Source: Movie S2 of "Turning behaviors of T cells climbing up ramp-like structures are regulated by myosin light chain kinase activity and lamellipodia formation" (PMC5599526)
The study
The authors make ramp-like structures about 5 µm high with smoothed edges in a transparent polymer (PUA) on glass coverslips, coat them with the adhesion molecule ICAM-1, and film mouse T cells (DO11.10 T cell blasts) that crawl from the lower flat plane onto the ramp. They use inhibitors and live fluorescence imaging to study how the cells behave there.

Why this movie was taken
To follow myosin II in a T cell climbing a ramp. The cell expresses MLC-GFP (myosin light chain fused to GFP) from a retrovirus. It appears to be the control condition (DMSO, no inhibitor); the movie legend names no drug. Pseudo-colour shows relative MLC-GFP intensity; no colour key is printed, but blue appears to be low and red to grey high. The yellow vertical line marks the interface between the lower plane and the ramp. Single panel, one image every 2 s, clock in mm:ss from 00:00 to 01:18. Scale bar 10 µm.

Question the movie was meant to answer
Where is MLC-GFP within the cell as it meets and climbs the ramp, does its distribution change over time, and how does it relate to the cell's shape and direction of movement?

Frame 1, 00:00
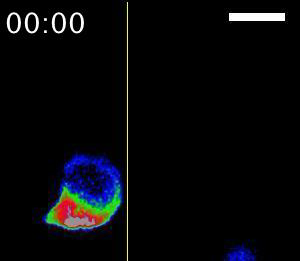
A mouse T cell blast sits on the flat plane beside a ramp, and its myosin II is already strongly polarised before it climbs. T cells crawl by integrin-based, amoeboid migration: LFA-1 grips the ICAM-1 coat, actin polymerisation pushes out a thin front, and myosin II contracts the actin cortex, typically at the rear, where it forms the uropod, releases adhesions and squeezes the cell body forward. The ramp, about 5 µm high, tests whether a change in surface shape alters that contractile organisation. MLC-GFP reports where myosin II is, though not directly whether it is active.

The cell, about 10 by 13 µm, has not visibly crossed the interface. Its MLC-GFP fills a dense crescent at one pole, drawn out to a pointed corner on the side away from the ramp, and an arm of moderate signal runs up the cortex nearest the ramp. The opposite half is rounded, with a weak rim around a dim interior, where the nucleus probably excludes the protein. If the rich pole is the rear, the cell is polarised roughly along the interface rather than straight at the ramp; a single frame cannot show its direction. Signal could also be raised by greater cell thickness there, but the contrast is steep enough to suggest real enrichment.

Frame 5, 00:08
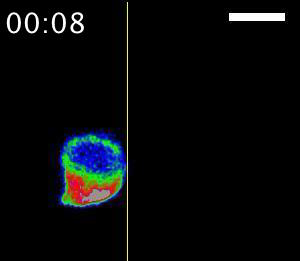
The T cell is crawling along the foot of the ramp with its myosin-rich pole behind, which settles the direction left open earlier: the dense MLC-GFP marks the rear. In 8 s both ends advance about 4 µm, close to 30 µm/min and brisk for a T cell, nearly parallel to the interface. Its ramp-facing flank drifts less than 1 µm closer and now just about touches the line, with no clear crossing.

The pointed rear corner shortens to a small nub, probably as LFA-1 bonds to ICAM-1 let go and myosin II contraction draws the tail in. As it retracts, the MLC-GFP peak shifts along the rear cortex toward the ramp side. This could be local recruitment there, or simply cytoplasm and cortex carried in as the rear rounds up. The weak rim at the front brightens and dims between frames, so it gives no evidence for myosin recruitment at the leading edge.

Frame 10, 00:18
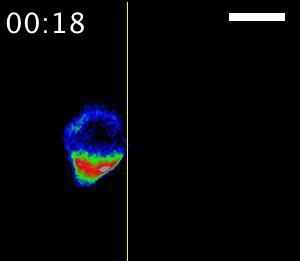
The T cell keeps crawling along the foot of the ramp, still driven from a myosin-rich rear, and has not started to climb. In 10 s its front advances nearly 5 µm and its rear nearly 4 µm, so speed is about unchanged and the cell lengthens slightly. A faint speck beyond the interface, clearest at 00:14 and 00:16, is barely detectable by 00:18. It is strongest when the whole cell is bright and weakens as the cell dims, so it may be the flank's thin edge overlapping the foot of the ramp rather than a probe that was withdrawn.

The clearest change is at the rear. The outer nub disappears and the broad back tapers into a wedge with a blunt tip nearer the cell's midline, while the MLC-GFP-rich zone narrows with it. This suggests that actomyosin contraction is drawing in the flanks to form a more compact uropod. The strongest signal lies just ahead of the tip, with the ramp-side patch persisting and an outer patch joining it for a few seconds. Because whole-cell brightness fluctuates, the smaller peak at 00:18 need not mean myosin loss. The front remains myosin-poor.

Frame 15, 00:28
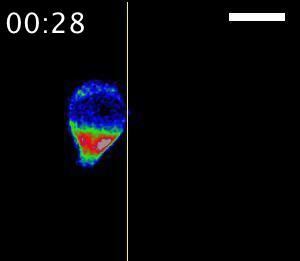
The T cell keeps crawling along the foot of the ramp in the same rear-driven mode. In 10 s its front advances a little over 4 µm and its rear about 3.5 µm, so it is slightly slower than before and still lengthening. By 00:22 the bulge on its outer front shoulder has smoothed away, leaving a symmetrical dome ahead of a narrower, tapering rear. This fits continued contraction of the rear flanks, perhaps pushing the cell body forward.

MLC-GFP stays packed behind the dim, probably nuclear, region, while the extreme tail is weak. Its maximum persists on the ramp-facing rear flank. At 00:24 and 00:26 the whole cell dims, yet this patch stays brightest, so the asymmetry is real; its larger size at 00:28 comes as the whole cell brightens again. The ramp need not cause this bias: in the companion movie of a T cell on a flat surface, the maximum also sits at times on one rear flank.

The flank touches the interface, and a faint speck lies beyond it at 00:28, but no climb is evident.

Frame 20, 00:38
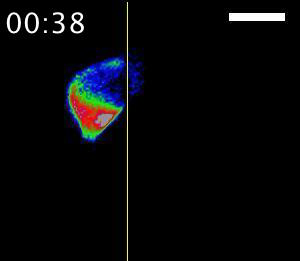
The T cell has started onto the ramp and is beginning to turn, while its rear still retracts along the foot. A small protrusion appears on its ramp-side front shoulder at 00:30. Faint signal crosses the interface at 00:32 and becomes a distinct lobe by 00:34, reaching about 3 µm past the line by 00:38, with most of that gain in one 2-s step. Actin polymerisation probably drives this myosin-poor lobe, though thinness or defocus on the ramp could also dim it.

The contractile rear changes at the same time. From 00:30 the outer side of the rear becomes as rich in MLC-GFP as the ramp-facing side, with two separate maxima by 00:32 to 00:34, although the whole cell also brightens then. By 00:36 the rich zone has spread forward along the flank facing away from the ramp, tilting towards a position behind the new front. This spread persists at 00:38 although the whole cell dims and the strongest patch is again on the ramp-facing side, so it is probably redistribution or local recruitment rather than flicker. Repolarisation is only partial. Rear and front change within a frame or two of each other, so the outer contraction could help steer the cell or could follow the turn. A moderate spot at the front corner may be a thicker fold.

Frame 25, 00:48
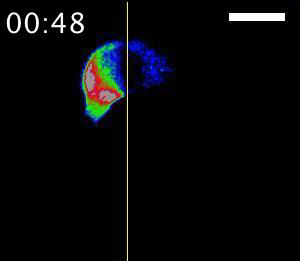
The T cell is now committing to the ramp, and its contractile rear is reorienting behind the new front. The lobe on the ramp reaches about 7 µm past the interface, up from 3 µm, while the outer flank moves in about 3 µm and the tail advances about 3.5 µm along the foot. The cell therefore moves diagonally, its old tail not yet realigned. Whole-cell dimming at 00:44 and 00:46 probably hides part of the lobe, so its apparent jump at 00:48 is unreliable.

At 00:40 MLC-GFP on the flank facing away from the ramp strengthens again into a maximum that nearly matches the ramp-side one, now further forward along that flank than the outer rear patch seen as the lobe emerged. It survives the dimming better than the ramp-side patch and is the more extensive at 00:48, which strengthens the case for real redistribution. Actomyosin there is well placed to push the cell body uphill. Because some outer enrichment was already present when the lobe appeared, the movie does not show whether it leads or follows the turn. The lobe stays myosin-poor; the dim area straddling the interface may be the nucleus. The front-corner spot weakens by 00:42, so it was transient.

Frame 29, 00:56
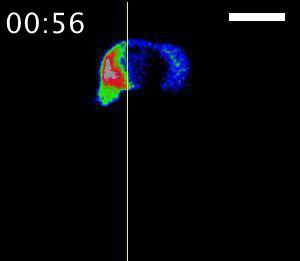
The T cell has nearly completed its turn and is now crawling up the ramp with its contractile pole behind it. In 8 s the front gains about 4 µm, to roughly 11 µm past the interface, and the outer flank follows by about 3 µm, while advance along the foot has almost stopped at the former front. The dim, probably nuclear, region also shifts about 3.5 µm onto the ramp, so the cell body is moving as well as the lobe.

The two MLC-GFP maxima join by 00:52 and become one patch by 00:54, centred on the outer flank, as the ramp-side maximum fades. Myosin II has thus realigned towards the new rear, where contraction could push the body uphill. The old tail pinches into a knob that is still being drawn in, so repolarisation is unfinished. The front brightens slightly but stays myosin-poor. The abrupt signal drop at the interface may partly reflect defocus on the ramp.

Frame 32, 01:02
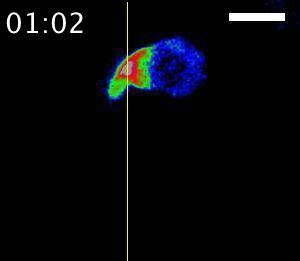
The T cell is now drawing its contractile rear onto the ramp and moving almost straight uphill. In 6 s the front gains nearly 3 µm, to about 14 µm past the interface, and the rear flank and the dim, probably nuclear, region follow by about 3 µm, so the whole body is moving at close to its speed on the flat.

The MLC-GFP maximum stays at the rear, directly behind the front, and reaches the interface by 01:02. The myosin-rich zone's forward edge does not simply travel with the cell: it stays at the interface until 00:58, then extends about 4 µm up the ramp by 01:02 while the rear flank moves less than 2 µm. Either myosin spreads forward along the flanks as the rear crosses, or the foot of the ramp was hiding signal just beyond it. Signal now runs across the interface without a break, and the front ahead is still dim, so the front-to-rear polarity itself looks real.

The old tail narrows to a knob trailing obliquely and lags at about 2 µm, probably because some LFA-1 bonds still hold while actomyosin pulls it in. The front broadens into a rounded, still myosin-poor lobe, consistent with actin-driven spreading.

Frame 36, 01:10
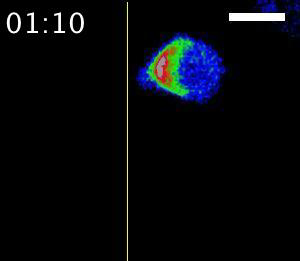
The T cell has pulled its entire body past the interface and now has a single front-to-rear axis pointing up the ramp. In 8 s the front gains about 3 µm, to roughly 17 µm past the line, while the tail tip advances over 5 µm. The cell therefore shortens and widens, as expected if rear contraction outpaces protrusion.

The tail lets go last. It thins to a necked knob by 01:04, and its largest step comes between 01:06 and 01:08, when it clears the interface, probably as the remaining LFA-1 bonds release. Its MLC-GFP fades as it thins and stays weak even when the cell brightens at 01:10. The whole cell dims over the same seconds, but the cortex just ahead of the tail keeps its maximum, so pulling probably comes from there. Whether that cortex has drawn in the tail's myosin, or the tail is simply thinner, cannot be told apart.

That cortex moves about 6 µm past the interface and becomes a nearly symmetric rear crescent with arms along both flanks, so repolarisation is essentially complete. The front's brightening at 01:10 follows whole-cell fluctuation; it remains myosin-poor.

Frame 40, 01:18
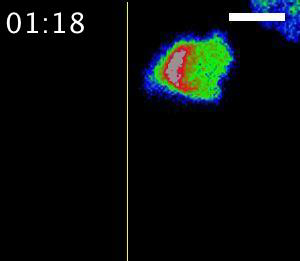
The T cell keeps its contractile rear as it climbs, but its front slows and splits. In 8 s the leading edge gains about 2 µm, to just over 19 µm past the interface, against 3 µm in the 8 s before, and the tail tip gains about 1 µm. The rear MLC-GFP maximum moves about 2.5 µm uphill, so actomyosin is probably still drawing the body forward.

From 01:14 the smooth front indents. The lobe nearer a second cell, still about 6 µm away, pushes out further while the notch and other lobe lag, perhaps because actin protrusion is becoming concentrated on one side. Whether this starts a turn is unknown.

MLC-GFP signal rises steadily over the whole cell: the front fills in from its shoulders until the dim central region is nearly lost, and the rear maximum enlarges about threefold. The neighbouring cell brightens in step, so focus or illumination probably explains much of the rise; thicker cytoplasm or some myosin redistribution into the front remains possible. The front is no longer dim in absolute terms, but the maximum stays behind it, so the realigned polarity persists.

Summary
This T cell crawls with a myosin-poor front, probably extended by actin polymerisation on LFA-1–ICAM-1 grip, and a myosin II-rich rear whose contraction probably retracts the tail and pushes the body forward. From 00:00 to about 00:30 it moves along the foot of the ramp at roughly 25–30 µm/min, with MLC-GFP packed behind a dim, probably nuclear, region. A protrusion appears on the ramp-side shoulder at 00:30, and a myosin-poor lobe crosses the interface at 00:32–00:34. Over the same seconds the outer side of the rear becomes as MLC-GFP-rich as the ramp-facing side, and by 00:36 the rich zone extends forward along the flank facing away from the ramp. Two maxima, one on each rear flank, are clear again from 00:40 and merge by 00:54 behind the new front, as the cell turns roughly 90° without losing polarity. The body moves almost straight uphill by 01:02, while the old tail lags and clears the interface only at 01:06–01:08. By 01:10 a nearly symmetric rear crescent points the cell up the ramp. By 01:18 the front has slowed and indented and the whole cell is brighter, but the maximum stays at the rear.

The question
The movie answers this partly. For this cell, location is clear: MLC-GFP is concentrated towards the rear on the flat (00:00, 00:18) and on the ramp (01:02, 01:18). Its distribution does change, shifting around the rear cortex during the turn (00:30–00:54; two maxima at 00:34 and 00:48) until it lies behind the uphill front. High signal coincides with the narrowing, retracting rear and low signal with the broad, advancing front, although the front is no longer dim at 01:18. The movie does not show whether myosin causes the turn, whether it is active, or whether the ramp triggers the shift. In the companion flat-surface movie a T cell also keeps a rear maximum and moves it from one rear flank to the other, so such shifts do not need a ramp. This is one cell, its brightness fluctuates, and no volume marker separates enrichment from thickness. In the companion CK636 movie separate cells dim and brighten together, so whole-cell fluctuation of this kind can come from imaging.

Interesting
The new protrusion and the outer-rear MLC-GFP enrichment arise within about 2 s of each other (00:30–00:34), and the forward spread along the outer flank becomes clear at 00:36, just after the lobe. Protrusion may choose the direction and contractility follow, as when polarised neutrophils steer their original front round rather than repolarise (PMC8595366), but the order here is not resolved because the cell brightens at the same time. Faster co-imaging of F-actin and MLC-GFP in many turns, on ramps and on flat ICAM-1, would test it, as would local optogenetic Rac or RhoA activation.

The old tail's MLC-GFP weakens as it thins before release, while the cortex just ahead stays rich. Myosin IIA activity is known to be needed for uropod detachment in T cells on ICAM-1 (PMC4136924), so the tail may be a passive, adhesion-held remnant pulled by that cortex. I am fairly sure that the maximum lies ahead of the tail but unsure of the mechanism; LFA-1 imaging by TIRF on flat ICAM-1, a volume marker and local laser ablation could test it.

From 00:50 to 00:58 the forward edge of the myosin-rich zone moves little over 1 µm and sits at the interface while the rear flank moves nearly 4 µm towards it; the edge then advances almost 4 µm up the ramp in 4 s. The foot of the ramp may hold back myosin-rich cortex until the body has crossed, or it may hide signal optically; I cannot tell which. Three-dimensional imaging with a cytoplasmic volume marker would separate them, and would also test whether the brightening at 01:10–01:18, shared with a neighbouring cell, includes any real myosin gain at the front.

